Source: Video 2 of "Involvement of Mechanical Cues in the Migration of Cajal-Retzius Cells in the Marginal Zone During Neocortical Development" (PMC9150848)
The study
Cajal-Retzius cells are early-born neurons that arise in several regions of the embryonic brain, including the cortical hem (CH) and the pallial-subpallial boundary (PSB). The authors cut pieces of each region from E12.5 mouse brains and culture them in gels of different Matrigel concentration, hence different stiffness.

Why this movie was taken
It accompanies the explant migration assay. Each explant sits on a collagen base under a layer of Matrigel; the assay runs for 2 days in vitro. Two panels: left labelled "CH 9.8", right "PSB 9.8", taken to be the source region and Matrigel at 9.8 mg/ml. The right panel is black in the first frame. Greyscale transmitted light (apparently phase contrast), with no visible fluorescent marker. The frame interval and total time are not stated; a mark at lower right seems to read 200 (probably µm).

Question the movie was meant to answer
How do cells behave around explants from the two regions in gel of the same concentration?

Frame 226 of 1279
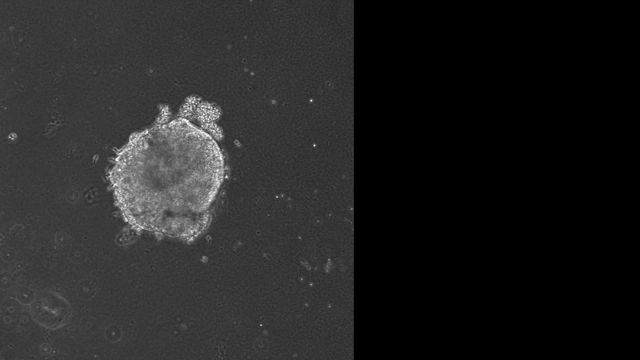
The cortical hem explant is a compact piece of E12.5 mouse brain, sitting on collagen under Matrigel. It should hold progenitors, newborn Cajal-Retzius neurons and other cells, which phase contrast cannot tell apart; the movie's opening title calls the migrants Cajal-Retzius cells, an identification these images cannot test. In the embryo, Cajal-Retzius cells leave sources such as the hem and the pallial-subpallial boundary and spread tangentially beneath the pia, where they secrete reelin and help organise cortical layering. To leave an explant, a neuron must loosen its contacts with neighbours, push a leading process into the laminin-rich gel, grip it through adhesion receptors such as integrins, and pull its nucleus forward by actomyosin contraction. Stiffness can affect each step, so comparing both sources at 9.8 mg/ml asks whether their cells differ in that response.

The hem tissue now seems to be at an early stage of dispersal. Most cells remain packed in a rounded mass with a sharp border, while short projections, probably leading processes or emerging cells, bristle from one flank. A few small bodies lie just outside and may be early migrants or cells shed at dissection. The lobes of rounded cells on one edge are probably loosened or damaged tissue rather than migration. The boundary explant is not yet shown, so no comparison is possible.

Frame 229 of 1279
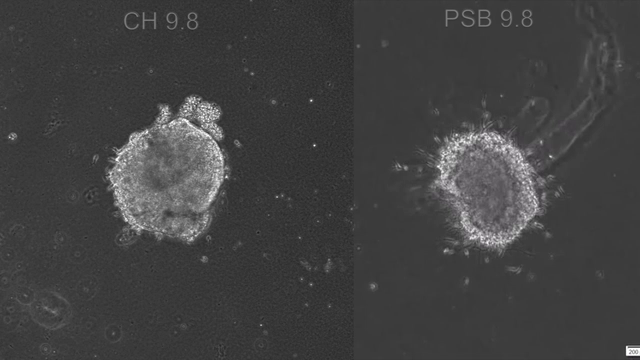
The pallial-subpallial boundary explant, now shown for the first time, has already released cells or extended processes around nearly all of its border. Short, spindle-shaped bodies point outward from its loosened rim, and some lie detached a short way into the gel. That radial alignment suggests neurons led by a process and moving away from crowded tissue, perhaps through mutual repulsion: in the embryo, interactions between Cajal-Retzius cells, partly through Eph/ephrin signalling, help control how they disperse [PMC4505395]. Phase contrast cannot confirm their identity, and some may be other neurons or progenitors.

The cortical hem is still shown in the same exposure as before, so it says nothing yet about change, but its border is sharper and bears fewer projections. Its cells may cohere more strongly or start invading later at this gel concentration, but a different starting time or dissection damage could also explain the contrast. This is a difference in state, not yet in speed. The long, folded band beside the boundary explant is probably a gel crease or tissue strand rather than a migratory stream.

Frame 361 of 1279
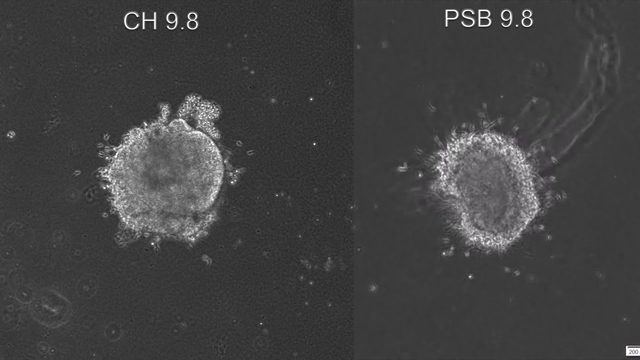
The cortical hem explant has moved from sending out short projections to releasing cells. Along the flank that bristled earlier, small elongated bodies push out of the rim, and several now sit in the gel with a gap behind them. One cell that was already free moved farther from the tissue and now carries a thin, forked process ahead of its body, as a neuron does when it samples two directions before pulling itself along one. Beneath the explant, a second cell left the rim's vicinity, met a stationary round neighbour and slid along it without turning back. A small group also emerged on the opposite side. Hem cells can therefore enter this gel, so their smooth border earlier reflected a later start more than an inability to invade. They leave mostly one by one, as expected if each loosens its adhesions and pulls itself along the matrix, though their identity remains unknown. The lobes of rounded cells stay put, which supports loosened or damaged tissue.

The boundary explant changes less: some outlying cells shift modestly, but its fringe widens little. Its earlier lead may thus reflect a head start rather than faster migration. The folded band stays still, consistent with a passive structure.

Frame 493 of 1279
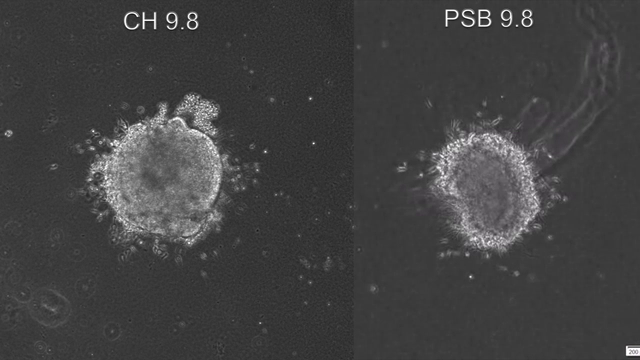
The cortical hem explant is now shedding cells steadily from several flanks, so early exits have become sustained dispersal. Small bodies fill the gel beside the previously bristling flank, along the underside and on the opposite side. The farthest cell there stretched along one arm of its forked process, shortened again and moved on, so its path bends slightly while still leading away from the tissue. Many others stay near the rim, and some are out of focus, suggesting they spread through the depth of the gel. Beneath the explant, the cell that had met a stationary neighbour passed it and kept going outward, while the neighbour stayed where it was. Touching another cell therefore did not reverse or stop this migrant, which argues against strong contact repulsion in that encounter, although the stationary partner may be dead or of another type. The core has become rounder and covers slightly more area than at the start, so the cells leaving have not visibly shrunk it. The smooth arc near the lobes remains intact, perhaps where cohesion or a surface covering holds cells back.

The boundary fringe mostly holds its place while outlying cells shift, and it gains little reach. This strengthens the head-start interpretation: the hem now advances more visibly, though one explant each cannot establish a regional difference.

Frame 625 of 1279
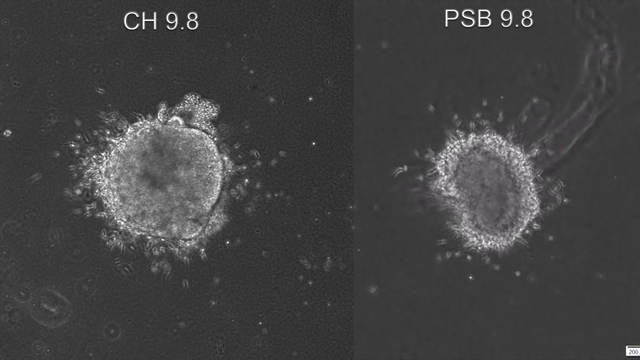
The cortical hem explant is releasing cells faster than they disperse, so the sparse fringe is becoming a dense halo. Elongated cells now crowd the previously bristling flank and the underside, mostly pointing outward, while others reach farther into the gel on the opposite side. The lone leading cell again moved away from the tissue, and another has advanced well beyond the upper flank. This steady outward bias fits persistent polarity, perhaps reinforced by repulsion from crowded neighbours behind; a diffusible cue from the explant could do the same.

The hem core also changes shape. Its edge draws back beneath the lobes, flattening the arc there and leaving the former crest as a rounded knob, while the other sides push outward, so the core remains nearly round and covers about a tenth more area than at the start. Tension at the tissue surface could pull it round; flattening, proliferation or swelling could enlarge it. Few cells cross the arc, so local restraint remains plausible.

Boundary cells lengthen and shift, with slight gains on the upper side, but their outermost cells barely advance. In this pair, the hem fringe now extends more, despite starting later.

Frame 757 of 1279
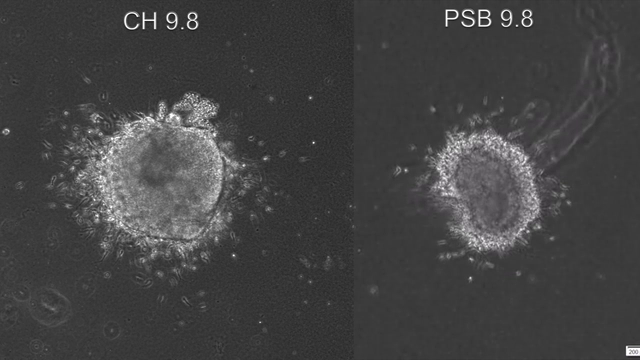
The hem explant's halo is now expanding outward while the explant keeps feeding it. Cells from the crowded flank spread into open gel and separate, the underside sends several elongated cells beyond the earlier edge, and the lone leader advances again. Yet the inner fringe stays dense, so departing cells are probably being replaced from the tissue. The outer cells travel singly rather than in chains, with gaps opening between them. That fits Cajal-Retzius-like contact repulsion, but persistent random movement from a crowded source would give a similar density gradient. Their sustained progress shows that this gel remains permissive, whether they squeeze through pores, remodel matrix or follow the collagen interface.

The smooth arc still lets few cells through, supporting local restraint.

Boundary cells also remain motile: some lengthen or shift outward along the upper rim and the flank below the folded band, and the formerly joined-looking pair on the opposite side separates. Their fringe gains only modestly, so the hem's lead grows in this pair.

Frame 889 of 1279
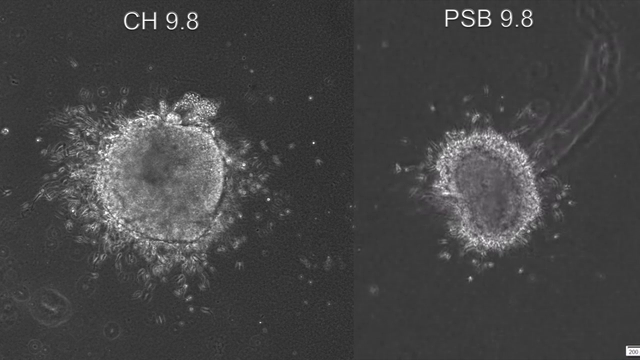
The hem explant is now in full radial dispersal: earlier emigrants push on while new cells fill the space behind them. The halo deepens on the previously bristling flank and most strongly on the underside, and more cells occupy the gel opposite. On the bristling flank, many bodies have become long and aligned outward, some nearly end to end. This qualifies my earlier single-cell picture: followers may be using paths opened by others, or neighbouring cells may simply share a direction. Contact repulsion could still drive the spreading, but crowding near the source would look similar. The core does not shrink despite this loss; it covers about 15% more area than at the start. Division may be replacing the cells that leave, or the tissue may be flattening as it settles, so its outline cannot measure how many have gone.

More cells now lie beyond the smooth arc, perhaps having come round its edges, so restraint there is partial.

A few boundary cells advance from the upper rim, and two or three elongated bodies emerge beside the side notch, but most of the fringe stays where it was. Movement there is largely confined to outlying cells.

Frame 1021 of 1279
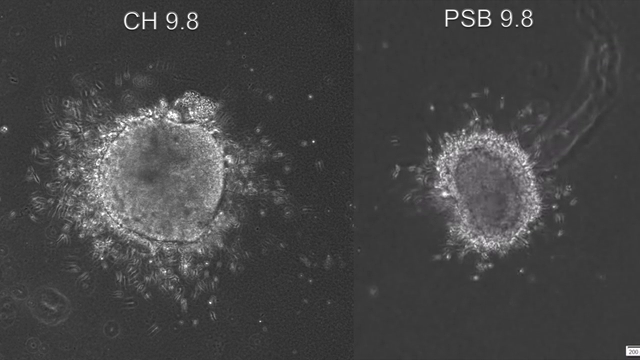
The hem explant's halo is loosening at its outer edge while staying dense near the tissue, as expected if emigrants keep spreading and new cells fill in behind them. Cells extend farther beneath the explant, beyond its upper flank and on the previously bristling flank, with wider gaps between the outermost ones. The lone leader has left the view, having covered about three-quarters of the explant's starting width on a nearly straight course. On the bristling flank, an outward row held through much of this interval and then broke into bodies at mixed angles. One cell beside it stretched a thin process across the row and moved along that process, roughly sideways to the radius. Neighbours can therefore line up for some time without being committed to one path, and individual cells do turn. In the embryo, interactions between Cajal-Retzius cells help randomise their dispersal [PMC4505395]; here, weaker crowding or a fading outward cue could have the same effect.

The hem core keeps enlarging slowly, so its supply is not visibly exhausted.

A few boundary cells appear farther from the upper rim and beyond the notched side, but they are sparse and most stay close. The hem still disperses more in this pair, though the unequal explant sizes complicate a regional interpretation.

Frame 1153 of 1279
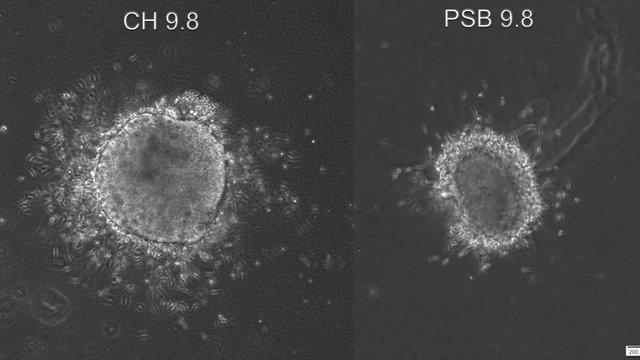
The hem explant's emigrants are spreading out more evenly, as earlier arrivals move apart and the space between them fills. The gain in reach is now greatest on the side opposite the crowded flank, where a loose group of cells moves together into open gel; the crowded flank itself gains a little. Underneath, the outer zone fills in more than its edge advances. Bodies near the tissue point outward, but farther out they lie at many angles. Contact repulsion that reorients cells in turn could produce this even spacing, as could persistent random movement once crowding eases.

The hem core shows a more continuous edge along the crowded flank, separating compact tissue from the halo. Overlying cells may have left, or the remaining cells may have tightened their junctions, although a focus shift could also sharpen it. The core has grown again, to about a quarter more area than at the start, so departures still have not visibly depleted it.

Boundary cells make small outward moves at the upper rim and notched side, but most remain in the thick fringe, which barely moves. Motility persists among the outlying cells with little net dispersal.

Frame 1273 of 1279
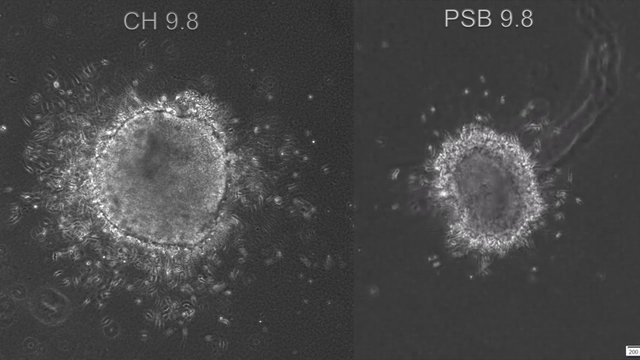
The hem explant's emigrants keep thinning outward into a broad, fairly even field as cells near the tissue follow. The crowded flank's halo loosens, its bodies lying apart at many angles and now almost reaching the limit of the view, and cells reach slightly farther on the upper flank and underside. Mutual repulsion or persistent random movement would still give this spacing. Fine outward-aligned streaks fan from the lower shoulder opposite the crowded flank, probably processes or cells leaving late. The rounded lobes also flatten and lose their outline as elongated bodies appear beside them, so my reading of them as passive, damaged tissue was too simple: they may contain motile cells, or migrants may be passing through. The core's edge stays distinct, and the core now covers roughly a third more area than at the start, having widened most toward the crowded flank. Proliferation, flattening or swelling could outweigh the loss of cells there.

Boundary cells make small moves, a few farther from the upper rim, but the thick fringe barely widens. In this pair, hem cells disperse farther at 9.8 mg/ml; unequal explant size, unknown cell identity and single examples prevent attributing that to region alone.

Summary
Cells leave embryonic explants by loosening attachments to neighbours, extending a leading process, gripping the matrix and pulling the cell body forward. At frame 226, the cortical hem explant was compact, with short projections on one flank. Single cells were leaving by frame 361, one with a forked process ahead of it, and a halo surrounded most of the tissue by 757. By 1021 and 1273 this had become a broad field, outward-aligned near the tissue but more varied in direction farther out. Persistent polarity, contact repulsion or random movement from a crowded source could each produce it. One migrant that met a stationary neighbour between 295 and 394 slid past and continued outward, so contact does not always turn these cells back. The hem core grew steadily, to roughly a third more area by 1273.

The boundary explant already had a thick fringe when first shown at frame 229. The fringe then hardly moved; outlying cells shifted and a few advanced beyond the upper rim and the flank below the folded band, but most stayed close through 1273. Real times are unknown. The hem panel also steps through fewer exposures than the boundary panel (about 77 against 88), so equal frame numbers may not mean equal culture times.

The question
The movie answers this partly. At the same labelled gel concentration, cells leave both explants, mostly as individuals, but hem cells disperse in greater numbers and farther. The boundary explant leads at frames 229 and 361; the hem has clearly overtaken it by 757, and the gap is widest at 1273, when the hem halo nearly fills its view on one side. Boundary cells can move here, but few gain much distance. The paper's companion movie at 7.8 shows a similar contrast in another pair: scattered free cells around the hem and a dense, attached fringe around the boundary tissue. That makes chance less likely, but two pairs cannot show that region is the cause: sizes and starting states differ here, and although the title names the migrants as Cajal-Retzius cells, no marker shows it. Two concentrations with one pair each also cannot measure the response to stiffness.

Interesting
1. The hem core enlarges despite losing cells, and a distinct seam separates it from the halo by 1273. Proliferation, flattening or swelling could explain this. I am fairly sure of the enlargement, less of its cause. EdU labelling, three-dimensional imaging and junction staining would help.

2. Hem cells leave unevenly: one flank releases many by 361 and 757, while the smooth arc beside the lobes releases few until later. Remaining basement membrane or meninges, or uneven distribution of migratory cells, could explain this. Meninges are a known substrate and source of the attractant CXCL12 for hem-derived Cajal-Retzius cells [PMC3368273], so fragments could also hold cells rather than block them. The asymmetry is clear; its cause is a guess. Orienting explants at dissection, then staining laminin and Cajal-Retzius markers such as reelin and p73, would test it.

3. Boundary cells in the thick fringe largely hold their positions between 361 and 1273, while the few outside it move. Stronger cohesion, firm anchoring to the gel or a shortage of migratory cells could keep them there, and most migrants may have left before recording began. I am fairly sure of the behaviour in this explant. Tracking labelled cells in size-matched explants from the moment of plating, with and without cadherin blockade, would separate these.

